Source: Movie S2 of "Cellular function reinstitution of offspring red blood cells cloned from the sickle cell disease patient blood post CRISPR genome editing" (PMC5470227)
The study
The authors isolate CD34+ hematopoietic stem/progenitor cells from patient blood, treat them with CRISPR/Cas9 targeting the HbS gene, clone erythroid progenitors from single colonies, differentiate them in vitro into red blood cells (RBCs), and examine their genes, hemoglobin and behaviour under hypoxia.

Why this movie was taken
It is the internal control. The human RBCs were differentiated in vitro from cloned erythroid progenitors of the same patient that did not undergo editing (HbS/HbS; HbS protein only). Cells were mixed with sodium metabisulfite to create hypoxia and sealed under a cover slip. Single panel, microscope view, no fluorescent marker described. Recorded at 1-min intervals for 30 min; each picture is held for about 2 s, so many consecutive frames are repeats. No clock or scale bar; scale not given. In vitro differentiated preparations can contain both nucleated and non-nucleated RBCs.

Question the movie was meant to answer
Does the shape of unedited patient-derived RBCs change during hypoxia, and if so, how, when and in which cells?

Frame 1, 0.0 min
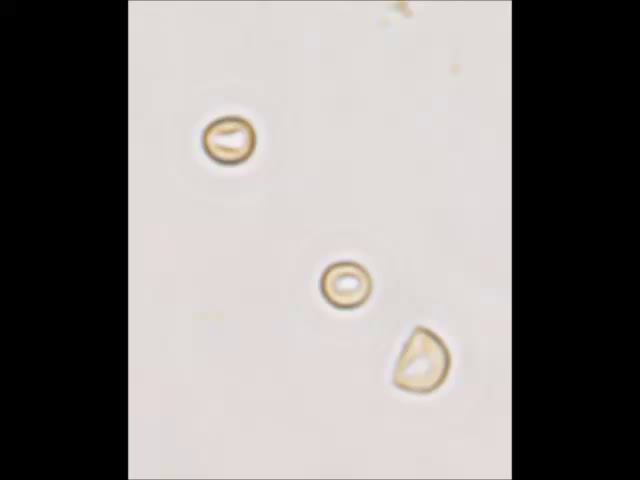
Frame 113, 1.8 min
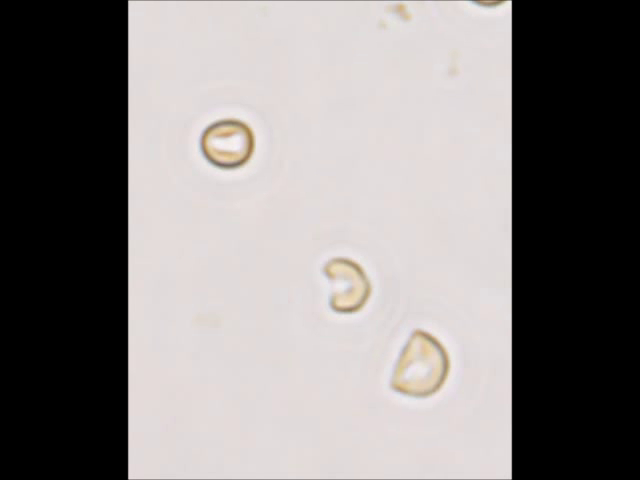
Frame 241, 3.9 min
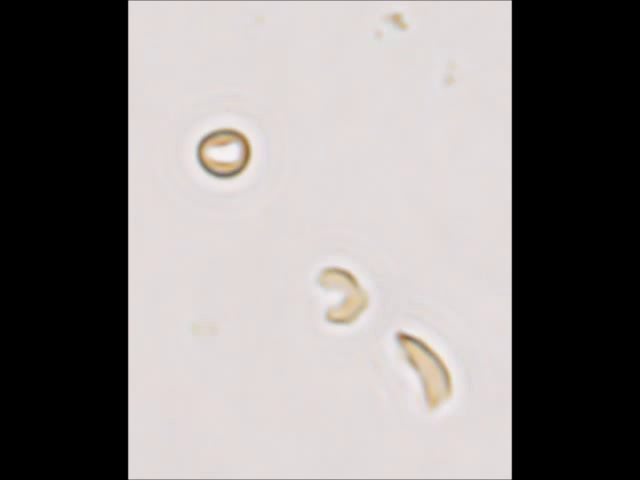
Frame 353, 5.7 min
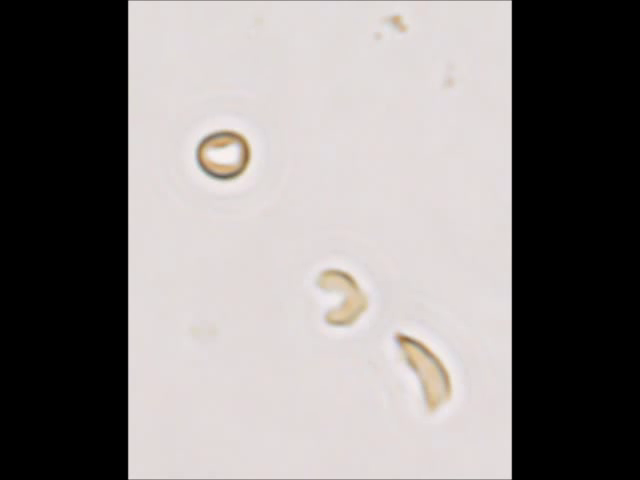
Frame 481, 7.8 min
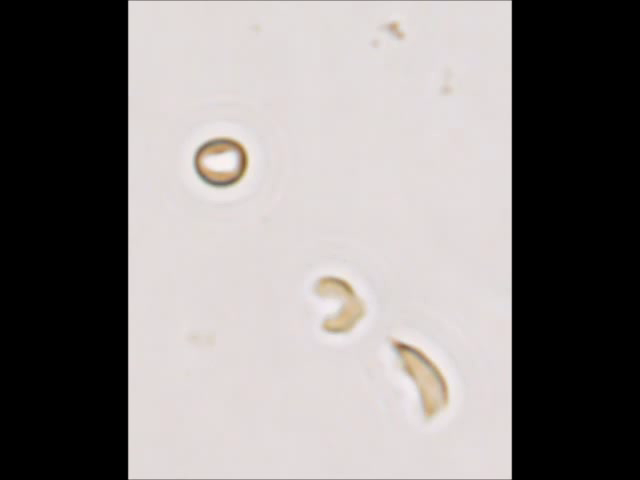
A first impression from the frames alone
The non-sickling cell shifts its absorption tone more than its sickled neighbours do. Seen in frames: the cup-shaped cell's rim changes steadily in hue as well as depth over 30 min, while the crescent and blade keep nearly their original hue and darken only modestly. The notes treated darkening as shared with debris and therefore uninformative. A whole-view focus or camera change should not by itself make one cell diverge so clearly, although a thicker, rounder cell would amplify it. Established knowledge: hemoglobin absorption changes on deoxygenation and on oxidation to methemoglobin, and methemoglobin keeps a liganded-like conformation that opposes HbS polymerization. Inference: the holdout may be slowly accumulating oxidized or otherwise modified hemoglobin, perhaps through metabisulfite chemistry or weak reductase activity, which could help protect it. Slower deoxygenation in that cell would be a rival explanation. The non-sickling edited cells noted as darkening in the companion recording fit a link between staying round and changing tone, but do not separate chemistry from lens effects.

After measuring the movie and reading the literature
Round cell's color shift tracks changing focus
A blood cell that stays round in low oxygen turns browner over 30 minutes, but both sickled neighbours and a debris speck shift the same way while the halo around all three cells widens, so a slow change of focus is a better explanation than a protective hemoglobin.

In this unedited sickle control, two cells sickle within three minutes and one cup-shaped cell stays round. The first reader proposed that the round cell alone changes hue, perhaps by accumulating methemoglobin that opposes polymerization. No spectra or focus stack exist, so the chemistry is untested, and the available comparisons go against it.

What is seen: the cup's red-to-blue density ratio rises from 0.39 to 0.59 on a constant, unsaturated background. But 2 of 2 sickled neighbours and the one debris speck shift too. After picture 3 the ratio rises 1.33-fold in the cup, 1.42-fold in the crescent, 1.24-fold in the blade and 1.94-fold in debris (1.5-fold with a fixed aperture). The cup leads the cells only in absolute change.

A focus check supports an optical cause. Bright halos widen in 3 of 3 cells (cup 9.5 to 16.3 pixels) and their width follows the colour ratio with rank correlations of 0.97-0.99 after picture 3. These are shared trends, so they show consistency, not proof. All four objects drift together by about 21 pixels, and debris sharpness changes. Shape also matters: the crescent's ratio fell from 0.37 to 0.28 on collapse, and a late-sickling patient cell from 0.35 to 0.31. A simple wave-optics model with fixed absorption gives a similar ratio range. Full conversion to methemoglobin should add only about 0.02-0.045 red density (standard constants), against 0.08 observed as coded.

Evidence against a purely focus account: in the edited movie, 2 of 4 cells shift by 0.10 although halos and debris stay stable. That shift briefly reverses at pictures 20-24, and changing cell relief or oxygenation may explain it. The cup's windowed light loss also rises, as real absorption would produce, though light scattered beyond the lens would too. The cup is redder than its neighbours at matched blue density, a difference already present by picture 10.

In patient blood, 3 of 3 cleanly tracked round cells barely change after picture 3, so staying round does not require a continuing shift.

The paper scores sickling and attributes unchanging cells to nuclei; Fig. 4c shows the cup darkening without comment. The nearest opened paper, PMC11011345, shows that refractive changes mimic absorbance in red-cell suspensions. My conclusion covers this one cup: the shift is real, shared and probably mostly optical. Why the cell did not sickle remains unknown.

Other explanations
1. Ordinary deoxygenation in all cells: about 40% as a minor contributor, 8% as main cause. For: expected; rise in window deficit; S1 shift without halo change. Against: debris shifts; red change too large for absorption.
2. Methemoglobin or modified hemoglobin specific to the round cup: 3%. For: largest absolute gain; higher R/B at matched blue; dithionite, another reductant, can leave some metHb. Against: proportional gain below the crescent's; debris; size; 3 of 3 tracked round S3 cells barely change after picture 3; S1 e2/e4 reverse briefly.
3. Slower deoxygenation of the cup: 2%; RGB video cannot time it, and the cup changes from the first picture.
4. True change in cell relief or refractive index (for example dehydration): 25% as contributor, 8% as main cause. For: S1 e2; inner ridges of the cup merge; volume loss raises apparent absorbance at 700 nm. Against: cup projected area 1841 to 1886 px, no shrinkage.
5. White balance or saturation: under 2%.

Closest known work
PMC11011345 (opened, passages): nearest. Red-cell volume and refractive index change apparent absorbance at 700 nm, where hemoglobin does not absorb. Same principle of optics mimicking absorption; differs in being suspensions under osmotic change, not single cells drifting in focus. Nothing biological is left as new here.
PMC3832362 (opened, passages): in vitro sickle red cells in metabisulfite on video; not all input cells sickle; out-of-focus and nucleated objects excluded in imaging cytometry. No tone measure in passages read.
PMC8415601 (opened, passages): oxy, deoxy and metHb spectra; dithionite, not metabisulfite.
PMC10511721 (opened, passages): single-cell absorptive cytometry of saturation and polymer, the proper form of this measurement.
PMC5470227 (source): tone not analysed.
PMC11256192 and PMC7916497: search-result abstracts only.

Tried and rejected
First reading of the S1 reversal as focus: rejected, because halo width, ring cell and debris stayed flat.
Windowed light deficit: noisy with background and neighbours, and its rise in the cup counts against pure redistribution; reported, not decisive.
Flat-plate simulation: segmentation failed.
Detrended correlations in the main movie: weak.
Searches on defocus and colour: no direct match.
Not possible here: single-cell spectra, focus stack, nitrogen-only hypoxia, reductant arm, bead control.

